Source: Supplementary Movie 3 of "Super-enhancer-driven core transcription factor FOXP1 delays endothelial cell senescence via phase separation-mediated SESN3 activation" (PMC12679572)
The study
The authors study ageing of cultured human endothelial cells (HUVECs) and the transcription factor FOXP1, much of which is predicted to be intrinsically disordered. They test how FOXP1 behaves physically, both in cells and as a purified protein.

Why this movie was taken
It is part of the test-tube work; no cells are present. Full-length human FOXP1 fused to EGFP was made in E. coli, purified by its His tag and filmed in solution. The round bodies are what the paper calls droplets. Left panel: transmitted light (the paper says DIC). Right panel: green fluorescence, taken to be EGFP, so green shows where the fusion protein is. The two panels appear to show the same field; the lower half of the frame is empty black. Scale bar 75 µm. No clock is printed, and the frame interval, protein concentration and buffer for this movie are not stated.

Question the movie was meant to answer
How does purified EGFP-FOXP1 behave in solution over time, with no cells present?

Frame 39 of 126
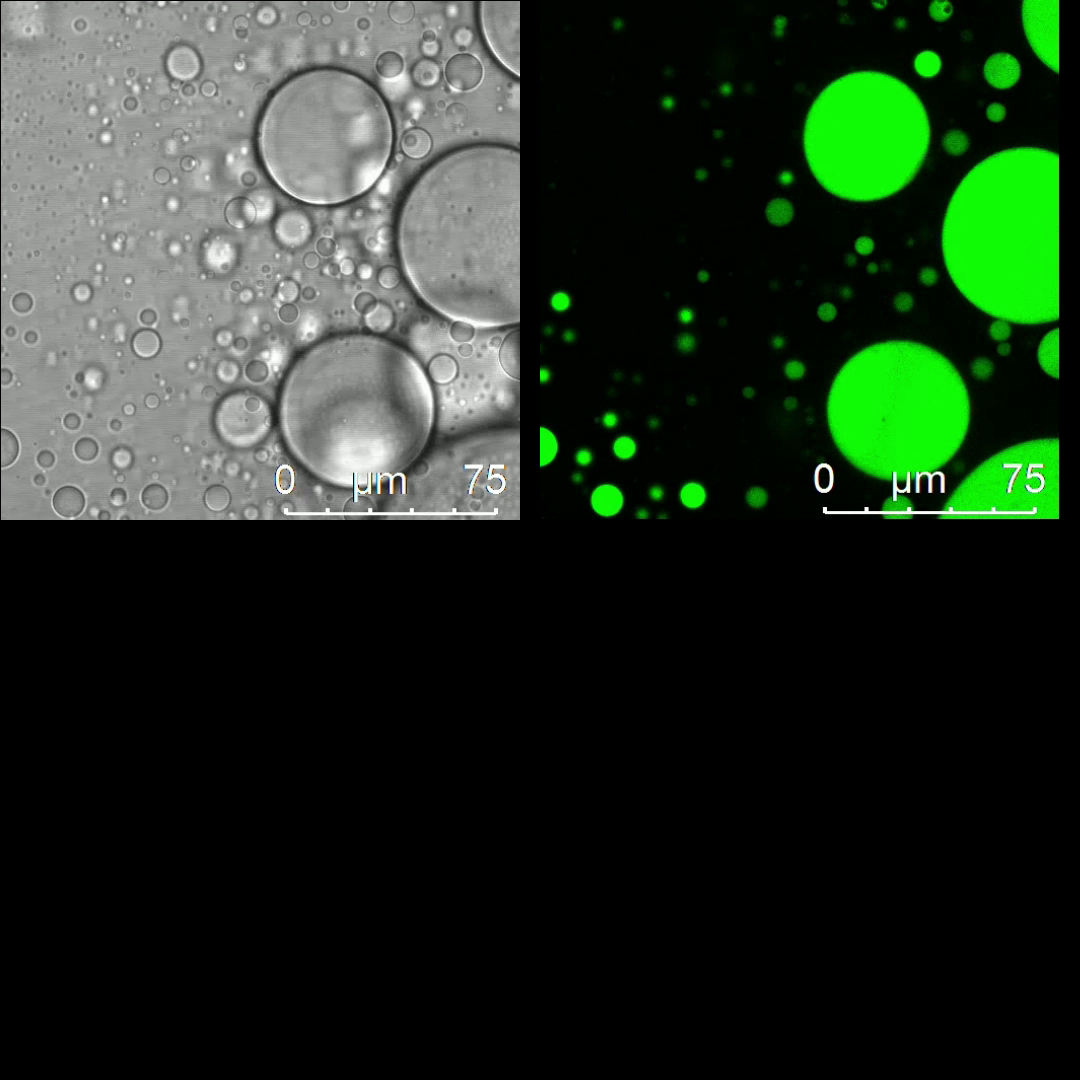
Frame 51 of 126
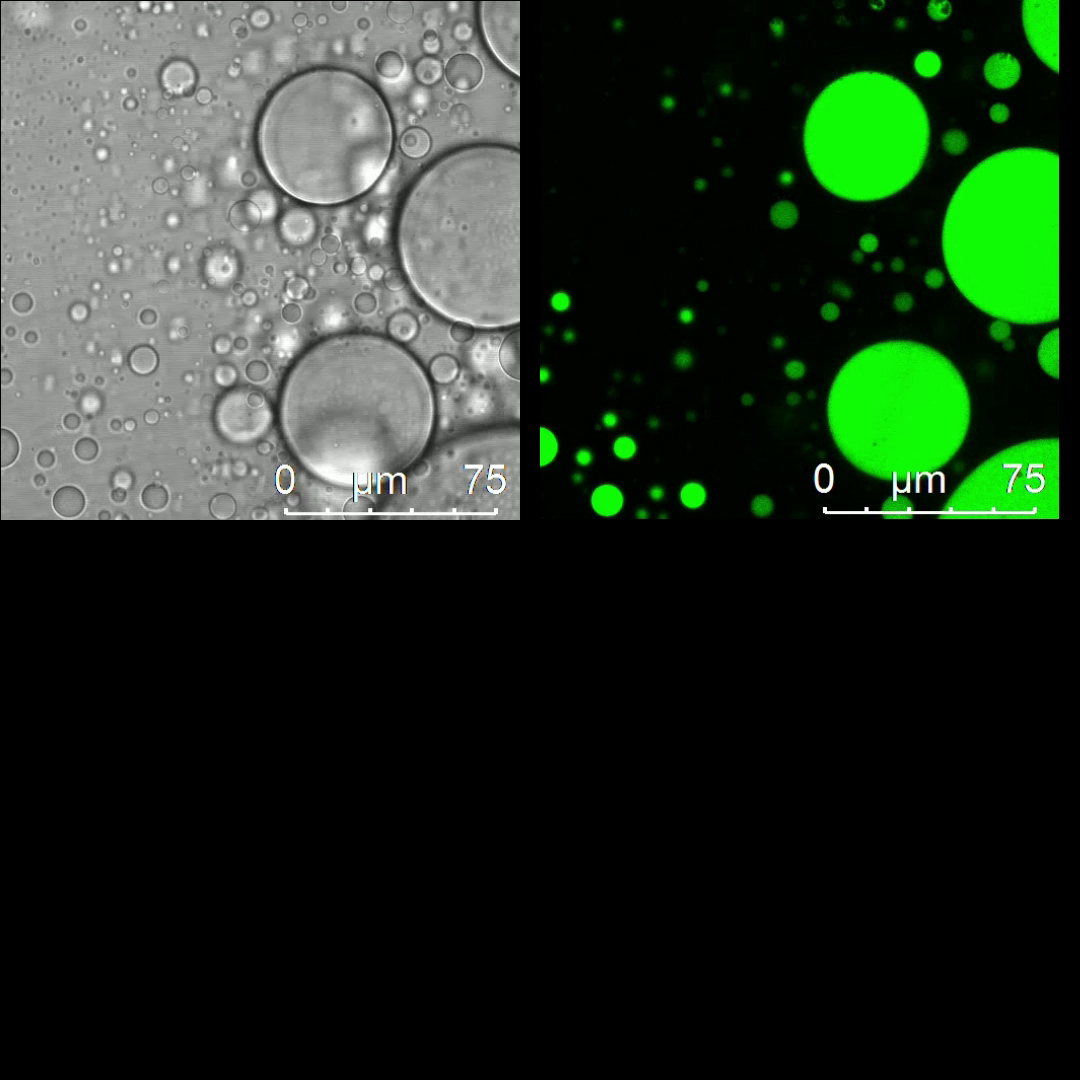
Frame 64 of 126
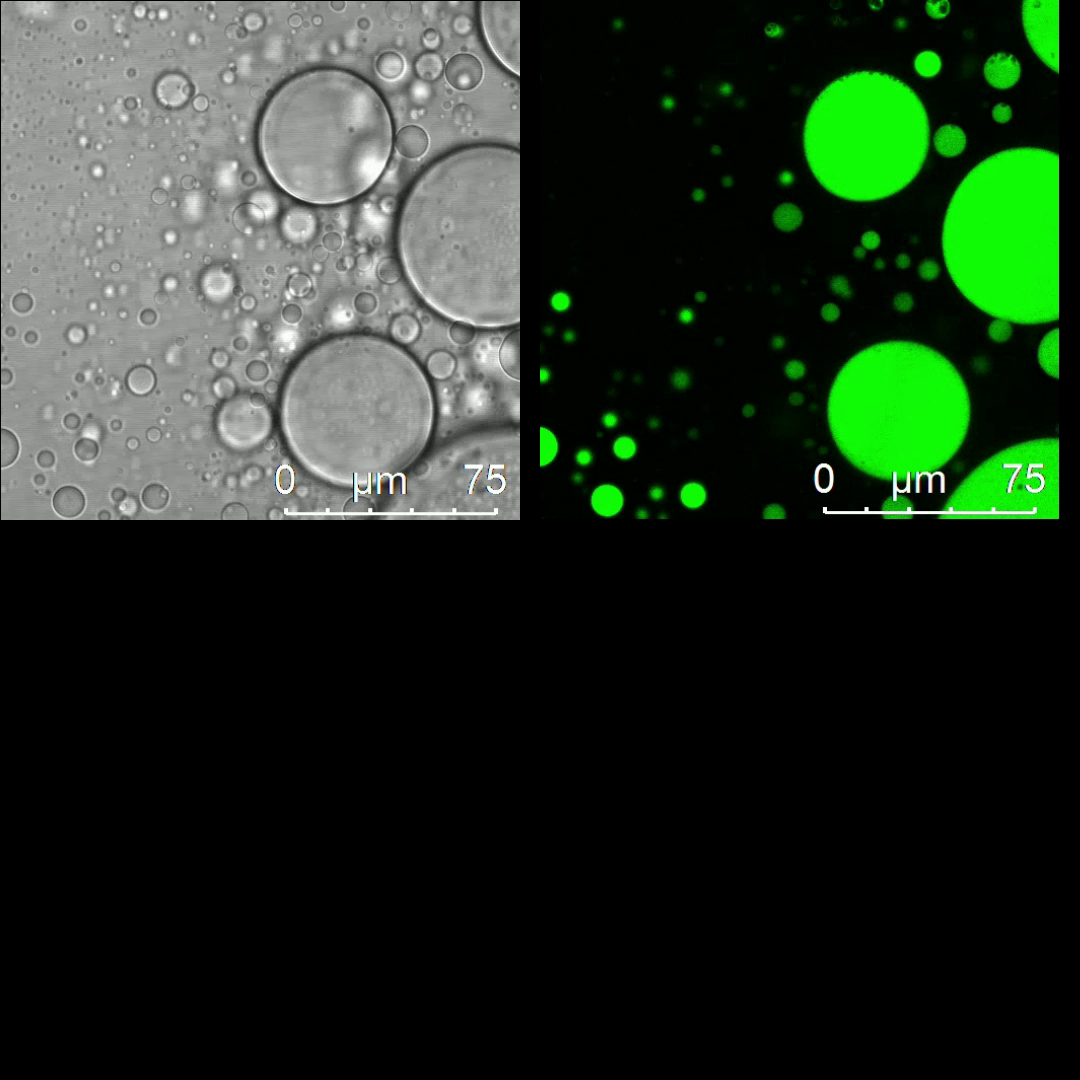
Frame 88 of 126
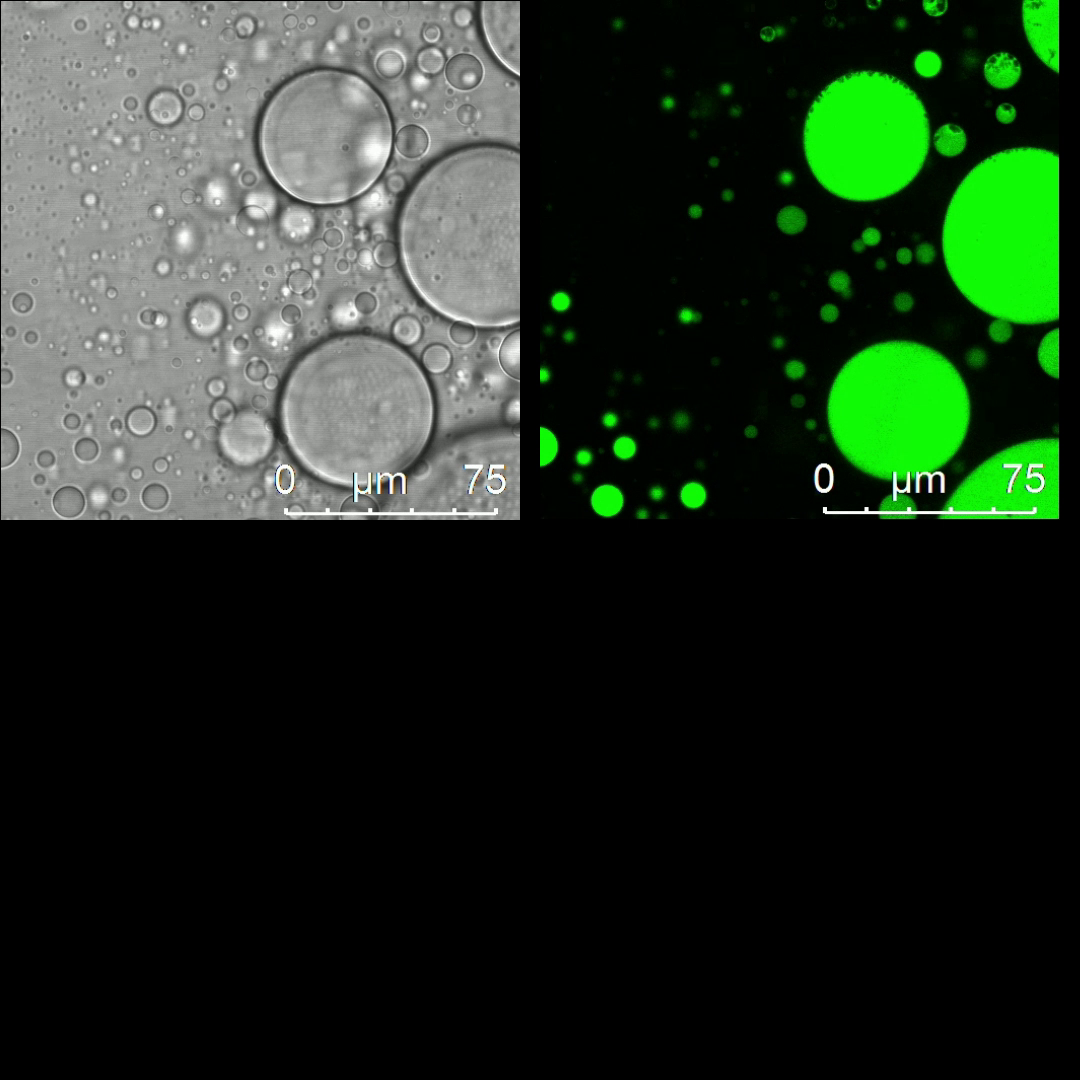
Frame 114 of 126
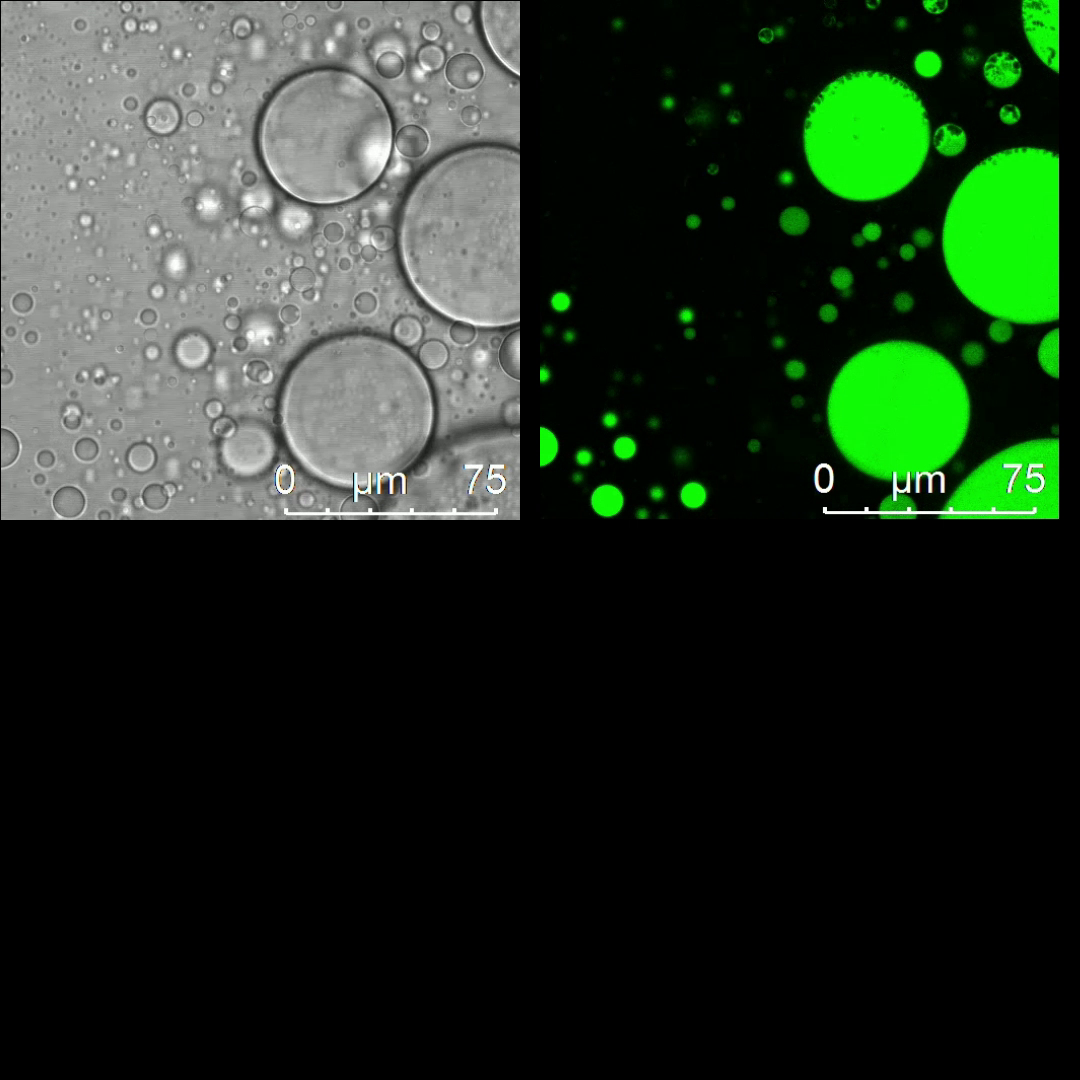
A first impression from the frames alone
One class of small droplet resists pitting although its neighbours open up. Seen: the bright, smooth droplet near the top, and a bright fixed one left of the fused droplet, stay unpitted to the end, while dimmer ones at similar or greater distance down the field are pitted. Resistant ones tend to be bright and immobile. Established: droplets of one equilibrium dense phase should share the same composition. Inference: they may differ in protein concentration, age, degraded or unlabelled protein, or in how they sit on the glass. Large saturated droplets do pit, so brightness alone is not protective. Saturation and blur of some bright droplets could hide small pockets.

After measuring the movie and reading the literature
One bright protein droplet stays smooth among pitted ones
As dark pockets spread down a field of purified FOXP1 droplets, one small, bright, stuck droplet stays smooth while eight dimmer small droplets in the same zone are eaten into, but one droplet is too few to show that brightness protects.

What decides the question, an unsaturated z-stack and FRAP on bright and dim droplets, does not exist, and the one count possible is not significant. The finding is therefore one striking droplet, not a class.

Purified EGFP-FOXP1 makes droplets that fuse, and here many also develop dark pockets. The file holds ten distinct images. Pockets appear first at the top of the field and spread downwards, usually opening on a droplet's upper side.

Seen: within the pitted zone eight small droplets are clearly pitted by frame 123, and one sharp droplet, bright and fixed at (387,64), is smooth (p=0.11). Its texture stays at 0.08 while two measured neighbours reach 0.23 and 0.35. Clipping would not hide deep pockets, which show at equally clipped rims of large droplets. Four other smooth droplets are too blurred to score.

Against a resistant class: five of the six sharp bright droplets lie below the zone, where dim ones are smooth too. Being fixed does not protect, since (462,70) is equally still and heavily pitted. Brightness does not protect large droplets.

Small droplets do seem to differ in brightness. Six sharp bright ones overlap in size with four sharp dim ones, and the closest match is at least 1.4 to 1.9 times brighter. Fig 5J shows a similar spread among smooth droplets. One equilibrium dense phase should not do that, though unrecorded height could contribute.

Untested: the cause. My leading inference is that less dense droplets expel protein-poor liquid and an already dense one has less to expel. In two pitted droplets the remaining material brightened, but one was coming into focus, the other lost signal, and two of four unpitted controls drifted up by 9-10 units over the whole movie. The equal rival is optical: pockets hardly register in transmitted light, so they may be thin features at the glass, and the bright droplet may meet the glass differently.

The paper describes only fusion and dissolution for these droplets; its spherical shell, Fig S9H, is the IDR1 fragment at one time point. Protein-poor pockets after a quick change are known, with size as selector (PMC9908939). What might be new is density as selector, on a single case. PopZ droplets, measured holographically, were nearly uniform in density (PMC12291466).

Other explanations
1. Focal plane / contact with the glass (0.35): pits are thin features at the glass contact, and the bright droplet meets the glass or the plane differently. FOR: in the pitted upper half of (462,70) green SD rises 11 to 32 while DIC SD stays 7-10, near background 6.8, against 20-21 for free small droplets; green discs of large droplets are smaller than their DIC outlines; (435>469,113) comes into focus, then pits. AGAINST: the bright droplet is sharp in the same plane, with DIC look like the pitted (462,70); DIC SD over that whole droplet does rise 10.7 to 17, though an overlying bright spot moves in. The DIC-green correlation was uninterpretable (0.59 before pits, 0.43 after).
2. Chance and position on a patchy front (0.25): 1 smooth against 8 pitted, p=0.11.
3. Saturation hiding shallow pits in (387,64) (0.05); blur hiding pits in the small fixed ones is likely.
Degraded or unlabelled protein, ageing or gelation are possible causes of a density difference, untested; no FRAP.

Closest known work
PMC9908939 (opened), the nearest: quick temperature or composition change makes protein-poor liquid nucleate inside condensates; larger ones form more, small ones escape. Same: pockets in some droplets and not others. Differs: selector there is size; here the smooth 30 px droplet lies between pitted ones of 39 and 22 px. Left as new: at most one case suggesting that initial density matters.
PMC10275875 (opened): vacuoles in DNA droplets driven by an enzyme; no resistant bright class in the passages read.
PMC12291466 (opened): PopZ droplets have a remarkably narrow refractive-index distribution, the contrast to uneven brightness here; notes that adhesion distorts droplets.
PMC11145189 (opened): glass adhesion can alter condensate properties; supports the wetting rival.
PMC8924231, PMC11288893 (abstract openings only): condensate ageing.

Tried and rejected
Immobility as protection: rejected by the still, pitted (462,70). Size as selector: does not sort the droplets in the zone. A Fisher test of stationary against moving droplets (p=0.005) was discarded: it left out (462,70) and counted blurred droplets. Fixed-annulus rim scoring of the fused droplet was unreliable, the disc not being round. DIC ring-radius fitting picked up overlapping droplets. Pit score also rose at (315,253) and (384,282) where droplets touched; not counted. Tracking of the droplet beside the fused one failed; it is counted by eye only.

